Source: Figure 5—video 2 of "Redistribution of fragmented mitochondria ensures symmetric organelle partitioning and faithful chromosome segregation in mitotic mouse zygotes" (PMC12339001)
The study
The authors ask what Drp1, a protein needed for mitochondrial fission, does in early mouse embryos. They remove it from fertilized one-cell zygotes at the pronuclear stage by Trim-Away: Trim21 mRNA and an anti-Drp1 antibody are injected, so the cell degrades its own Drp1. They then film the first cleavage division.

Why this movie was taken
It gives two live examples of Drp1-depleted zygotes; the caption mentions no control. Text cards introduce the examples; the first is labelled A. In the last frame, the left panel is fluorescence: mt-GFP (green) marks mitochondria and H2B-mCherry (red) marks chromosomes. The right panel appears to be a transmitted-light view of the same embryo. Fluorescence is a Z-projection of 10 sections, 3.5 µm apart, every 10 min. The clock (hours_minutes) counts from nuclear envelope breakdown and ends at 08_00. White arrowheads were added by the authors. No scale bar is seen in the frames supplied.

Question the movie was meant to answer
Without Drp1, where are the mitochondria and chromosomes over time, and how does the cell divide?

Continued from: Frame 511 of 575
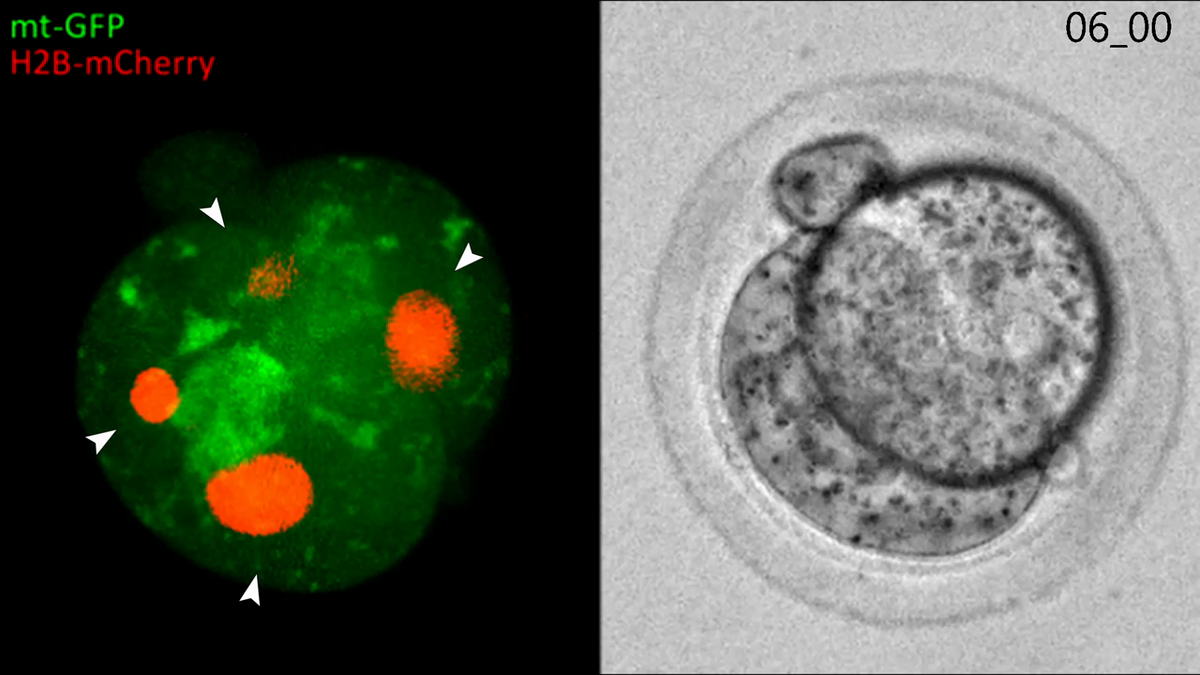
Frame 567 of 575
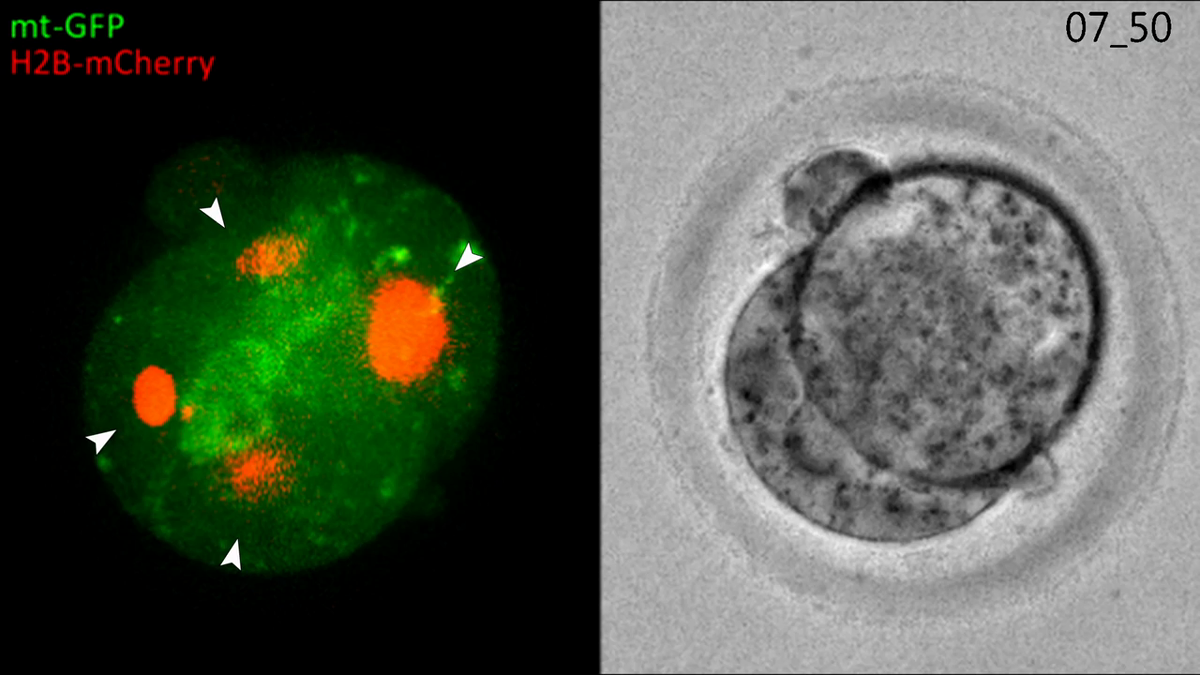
Example B's embryo remains two blastomeres with four separate nuclei. Almost eight hours after nuclear envelope breakdown, none has fused or recondensed, as expected in the long second interphase of mouse embryos. The lower nucleus was still bright and oval at 06_40 but faint and ragged at 06_50, in the same step that the mitochondrial pattern and zona focus changed. It therefore probably left the imaged depth as the embryo or focus shifted; nuclear breakdown is unlikely.

The new depth shows mt-GFP as a broad band running from between the left and lower nuclei toward the right one, so it probably reaches into both blastomeres. This weakens my suggestion of unequal mitochondrial inheritance, though mitochondria still occupy the space between nuclei. A thin mt-GFP strand between a bright peripheral cluster and the right nucleus also shows at this depth; it may be elongated or chained mitochondria, as expected without fission.

A small H2B-mCherry speck beside the left nucleus, faint at 06_10, is clear from about 07_00. Its brightening follows the depth change, so it need not mean growth. It may be a micronucleus from a chromosome lost during the disordered anaphase, but a reporter aggregate is possible. A rounded outline in the lower blastomere near the left nucleus modestly supports placing that nucleus there.

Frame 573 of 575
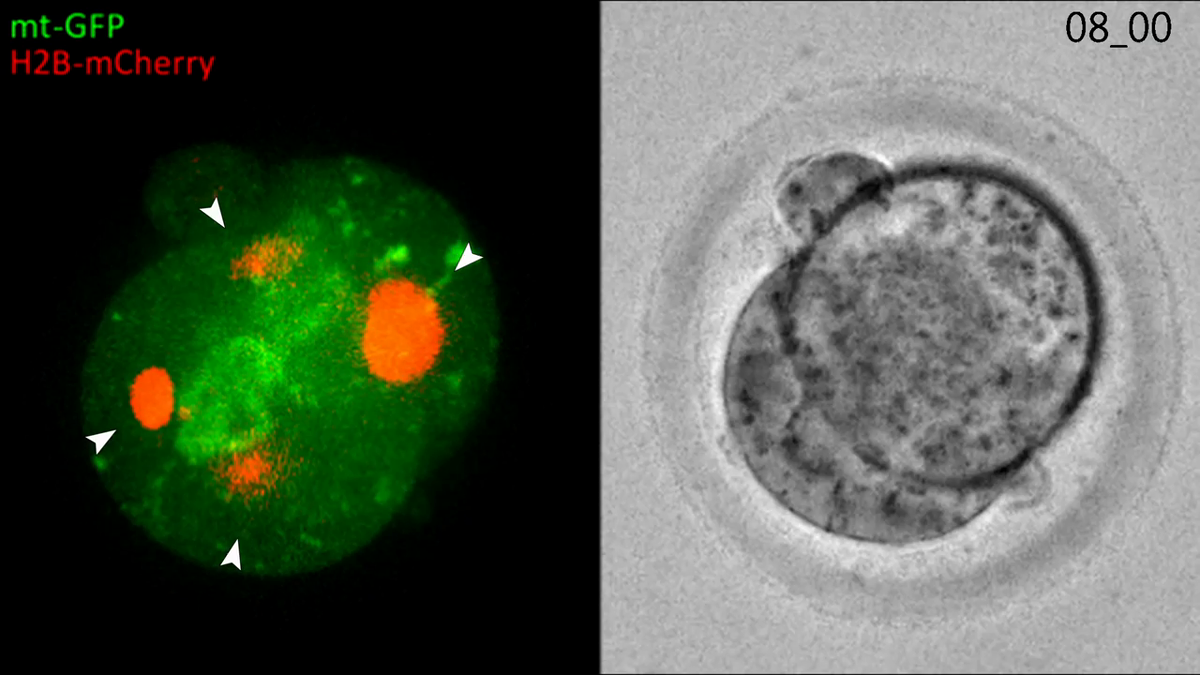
Example B's embryo ends the movie as it was: two blastomeres in interphase with four separate H2B-mCherry nuclei, none fusing or recondensing over these last 10 minutes. The small speck beside the left nucleus persists, though dimmer, so it is probably a real body such as a micronucleus rather than noise, but an aggregate is not excluded. The central mt-GFP band shifted only slightly and still lies between the nuclei, and the thin strand beside the right nucleus persists.

Both examples therefore reach the same end state by regression of extra furrows while one division plane holds. Example A's chromosome groups met at an angle and B's never met, so failure of the parental genomes to share one spindle axis is the likeliest common fault. That fits other work in which misaligned parental spindles in mouse zygotes gave binucleated blastomeres or three to four daughter cells (PMC8563290). Whether clumped mitochondria cause it cannot be settled here, without a control, labelled spindles or the earlier pronuclear migration.

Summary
In mouse zygotes, microtubules assemble around each parental genome and must then align so that both segregate along one axis; anaphase spindles position the furrow. Both Drp1-depleted zygotes began with two separate H2B-mCherry groups, probably the parental genomes.

In example A, the groups lay almost end to end but at an angle from 01_00 to 01_40, and three chromosome masses occupied three lobes by 02_00. A second furrow marked off a third lobe by 02_40, was deepest at 03_00 and had regressed by 03_40, leaving two binucleate blastomeres.

In example B, the groups stayed a little under half a cell diameter apart and never met. Two anaphases probably occurred between 01_50 and 02_00, and four lobes formed by 02_10. Most furrows relaxed, the last by about 05_00. Two blastomeres with four nuclei remained at 08_00, without visible fusion, although nuclear assignment to each cell is partly inferred.

Mitochondria stayed concentrated centrally, between or beside the chromosomes. Misaligned, separate spindles probably explain both outcomes, as in mouse zygotes whose parental spindles were experimentally misaligned (PMC8563290), but microtubules were not labelled.

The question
Partly answered. The movie shows where mitochondria and chromosomes lie: mt-GFP forms a central mass with peripheral clusters, while chromosome groups remain separate or meet at an angle (frames 77, 305 and 383). It also shows disordered cleavage: three lobes in A (frame 155), four in B by 02_10 (between frames 387 and 439), then reversal to two blastomeres with multiple nuclei (frames 219 and 573).

It does not show that Drp1 loss or clumped mitochondria caused this. There is no control in this movie, no spindle marker and no earlier pronuclear migration, and A's groups met despite the mitochondria. In a companion movie from the same study, a zygote not described as depleted keeps its pronuclei side by side, forms one plate by 01_00 and divides into two cells with one nucleus each. Another Drp1-depleted companion zygote does form one plate, so the fault is not inevitable. Limited imaging depth leaves some sister sets and nuclear positions uncertain.

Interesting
1. Deep furrows regressed while one division plane held. Extra furrows may form between non-sister sets and lack a stabilising midzone. The regression is clear; this cause is a guess. Imaging microtubules with PRC1 or centralspindlin, and tracking sister sets, would test it.

2. In example B, two distant chromosome groups seemed to enter anaphase almost together (01_50–02_00). A companion Drp1-depleted zygote with separate groups did so too, within one 15-minute interval. Shared cytoplasm may synchronise them, perhaps through a common spindle-checkpoint signal. I am moderately confident in the timing, given coarse sampling and limited depth. Faster, deeper imaging with parent-specific centromere labels and a securin reporter would test it; locally delaying one spindle's attachment would show whether the other waits.

3. A small H2B-mCherry body lay beside B's left nucleus, faint and intermittent from about 05_50 and clear from 07_00 to 08_00 after the imaged depth changed. It could be a micronucleus holding a lost chromosome, implying missegregation. Confidence is low, because a reporter aggregate is possible. DNA and lamin staining, centromere counts and single-blastomere sequencing would distinguish these.

